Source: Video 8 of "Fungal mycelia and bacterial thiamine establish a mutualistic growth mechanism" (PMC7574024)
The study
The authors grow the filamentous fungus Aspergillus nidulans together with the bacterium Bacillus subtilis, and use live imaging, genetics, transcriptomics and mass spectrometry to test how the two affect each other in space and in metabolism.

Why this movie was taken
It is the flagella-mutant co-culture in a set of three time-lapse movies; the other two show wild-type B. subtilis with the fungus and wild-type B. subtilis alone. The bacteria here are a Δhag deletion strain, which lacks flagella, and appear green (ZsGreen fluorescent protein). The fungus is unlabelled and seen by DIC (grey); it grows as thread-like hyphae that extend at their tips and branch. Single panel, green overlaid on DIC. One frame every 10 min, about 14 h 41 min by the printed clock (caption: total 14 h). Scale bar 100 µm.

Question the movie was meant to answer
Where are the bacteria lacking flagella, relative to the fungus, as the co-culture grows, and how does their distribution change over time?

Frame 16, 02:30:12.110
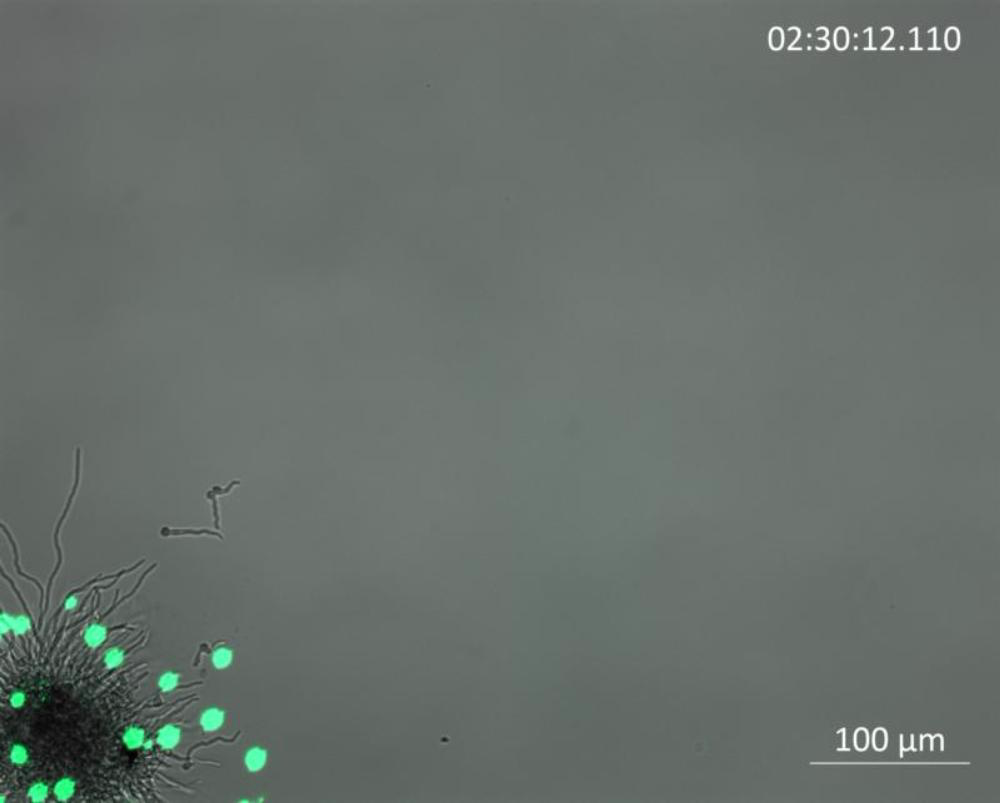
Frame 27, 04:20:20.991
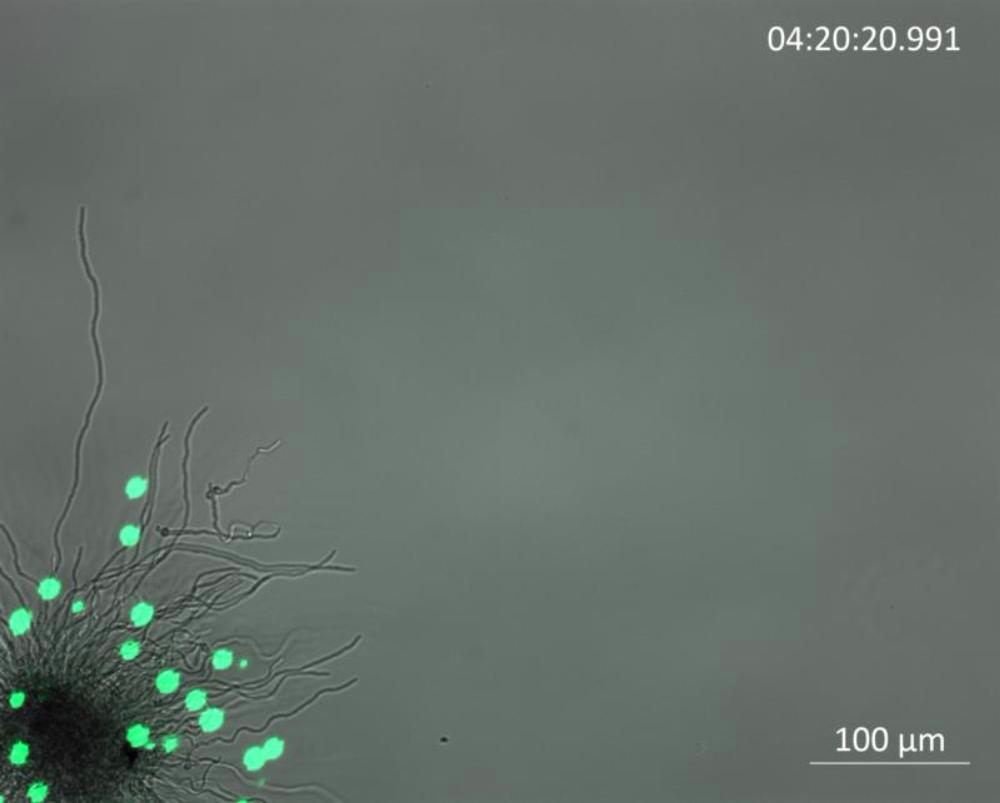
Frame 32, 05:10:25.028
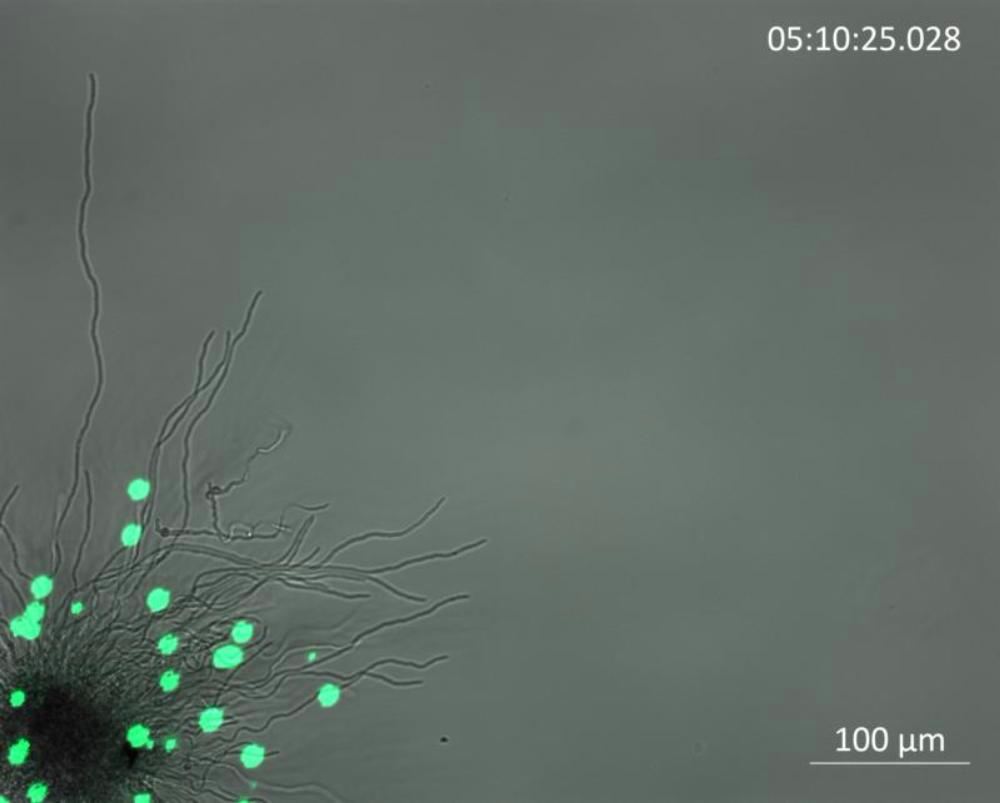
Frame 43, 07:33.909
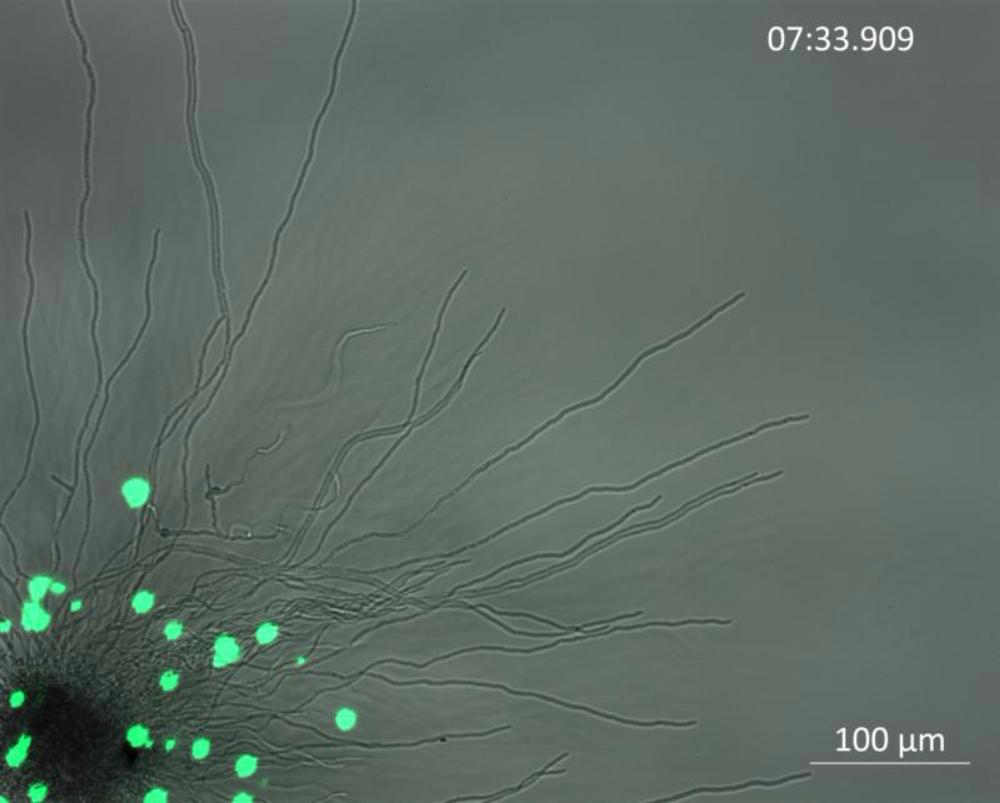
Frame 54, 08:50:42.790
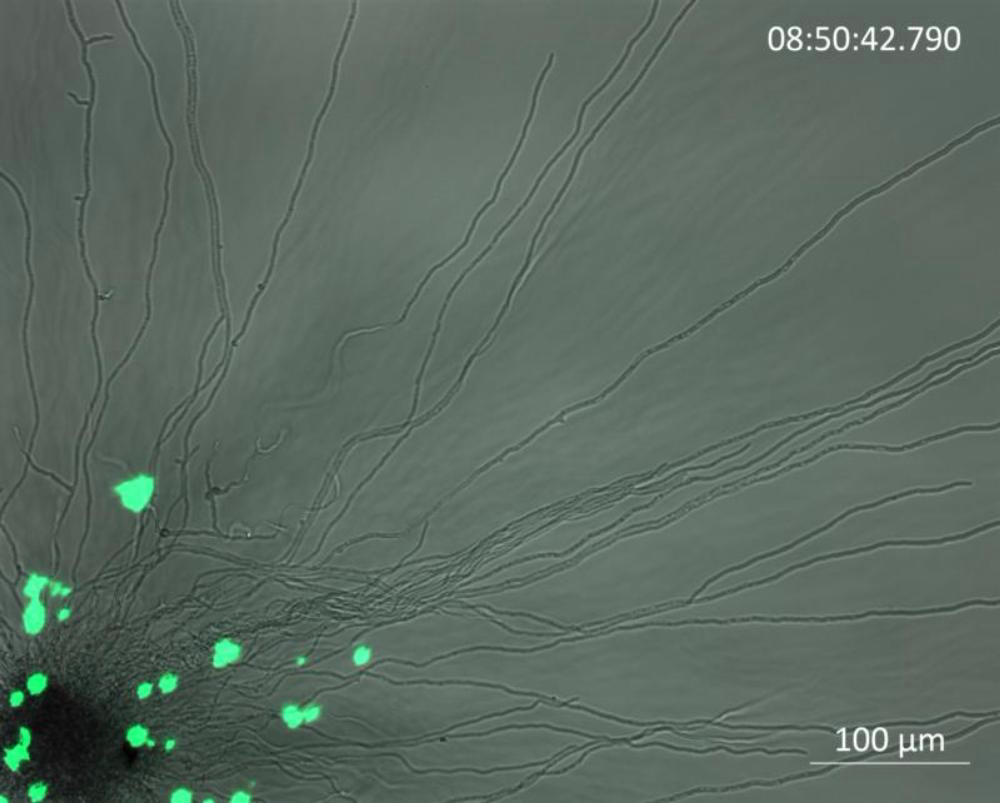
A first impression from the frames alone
Whole clumps of non-swimming bacteria jump tens of micrometres along and across hyphae, often reversing. Seen: Δhag clumps keep their compact shape while relocating roughly 20-80 µm between frames or over a few frames. One goes out along the leading hypha and then crosses to neighbouring hyphae (frames 18-23). Another reaches the farthest bacterial position around frame 51 and comes back by frame 56. Nearby clumps move the other way or stay still. Established: cells without flagellin cannot swim, and the wall behind a hyphal tip does not slide forward. Inference: the growing hyphal mesh carries a liquid film whose local currents or capillary menisci tow intact aggregates, or shifting hyphae push them. A two-way shuttle with no net advance would be a flagella-independent mode of transport on mycelium. It might also explain why losing flagella abolishes colonisation of the front but not all movement.

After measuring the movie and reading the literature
Non-swimming bacterial clumps shuttle on fungal threads
In one movie, compact clumps of bacteria that cannot swim rest and then hop roughly 10-35 micrometres between ten-minute frames, some going out and coming back, while the fungal threads beside them stay still; a moving water film is the likely but untested cause.

What moves the clumps is untested: there are no beads, dye, killed clumps or Δhag-alone movie, and only one field. What is seen is firm. Bacteria without flagella remain near the inoculum, as the paper says, but compact clumps hop between ten-minute frames, mostly in frames 18-60. Under a strict rule, where one clump vanishes and only one appears nearby, there are 53 hops, 42 over 5 µm and 26 over 10 µm, the largest 35 µm. Drift is at most 0.14 µm. These hops come from about ten runs, so they are not independent. At least four clumps go out and come back or alternate. In 48 of 53 hops the clump keeps its area, but the most striking traveller, which runs from 226 back to 129 µm from the inoculum, shrinks by 55%. Crossing open agar was seen once. Hops of 80 µm in one frame are not supported.

The hyphal walls are not the vehicle: DIC shift was zero in 56 of 56 steps over 8 µm and at most one pixel in 59 of 60 small windows. Growing tips may push some early outward hops, but 28 of 53 hops are inward. Sliding motility needs surfactin, which strain 168 lacks. Towing by the water film is the best inference, at about 0.65. In the faster Δhag movie, cells wait and then burst up to 20 µm in ten seconds. But 55 of 56 of those moves go one way, so the reversal does not repeat. In the main movie close neighbours often stay still (27 of 36 cases) and nearby moves are not aligned, which speaks against one current and leaves local menisci or pinning and release. Onset after hyphal arrival fits three clumps and fails for a fourth. The still control without fungus is wild type, not Δhag.

An early outward, later inward bias (7 of 10 outward, then 22 of 34 inward) is a lead only, because the split was chosen afterwards and few clumps contribute.

The paper reports slow Δhag flow to the tip (Figs 1E, S3C) and plots this movie as a kymograph with abrupt bars and a 16 µm/h arrow. Clump hops may contribute to that slope; this is inference. Shuttling was not found in the passages read. The nearest print is pulsing, occasionally reversing films on Pythium (PMC13637486). What is left is a modest new case: clumps of a flagellin mutant going out and back on Aspergillus. Beads and killed clumps imaged every few seconds would decide it.

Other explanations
1) Towing by sliding or swinging hyphal walls: DIC shift zero in 56 of 56, and <=1 px in 59 of 60 small windows; excluded above about 0.6 µm for structures visible in this plane, though a single out-of-focus or aerial hypha could be missed; about 0.06. 2) Pushing by growing tips: fits some early outward hops; tips extend about 10 µm per frame by eye. Inward hops (28 of 53 strict) and steps up to 35 µm speak against; tip contact was not scored hop by hop; about 0.15 as main cause. 3) Active flagella-independent sliding: needs surfactin and spreads as an expanding film (PMC1501027); strain 168 lacks surfactin; about 0.04. 4) Unseen carrier (mite, amoeba, motile contaminant): none seen, not excluded; about 0.06. 5) Drift, splicing or mislinking: drift 0.14 µm, continuous hyphal growth, and 42 hops >5 µm survive the strict rule; about 0.04.

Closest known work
Nearest: PMC13637486 (opened; dated 2026): in Pythium, pulsing liquid films (5 of 26 observations) move Pseudomonas putida rapidly and occasionally invert the flow. Same: reversible film-linked transport. Differs: oomycete, flagellated single cells, microfluidic channel. Left as new: compact clumps of a flagellin mutant moving out and back on Aspergillus on agar. PMC9476585 (opened): in printed devices, flow in a thick film carries non-motile ΔfliM cells; none cross without flow. PMC13300857 (opened): non-flagellated Staphylococcus aureus clumps between Aspergillus flavus hyphae, then spreads in a wave; agr-dependent, not shuttling. PMC5780524 (opened): suggests passive pushing or dragging by fungal growth. PMC1501027 (opened): surfactin-dependent sliding of B. subtilis hag. PMC9565521 (search result only): Candida-Streptococcus group mobility. PMC7574024 (source): Δhag flow to the tip.

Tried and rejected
Drift. Hyphal wall motion, whole and small windows. One coherent current (not aligned nearby). Frame 47 74-µm link, false. The looser maximum of 46 µm (frame 58) is not confirmed by the strict rule. The claim that clumps stay fully intact: narrowed, one lost 55% of area. Frames 77-78 out-and-back 20 µm hop at one spot may be an exchange of small objects, not used. Onset strictly tied to hyphal contact: three clumps fit, D does not. Reversal in Video 5: 1 of 56, a 2.6-µm shift in a large patch, so absent. Video 6 as a clump comparison: not usable.

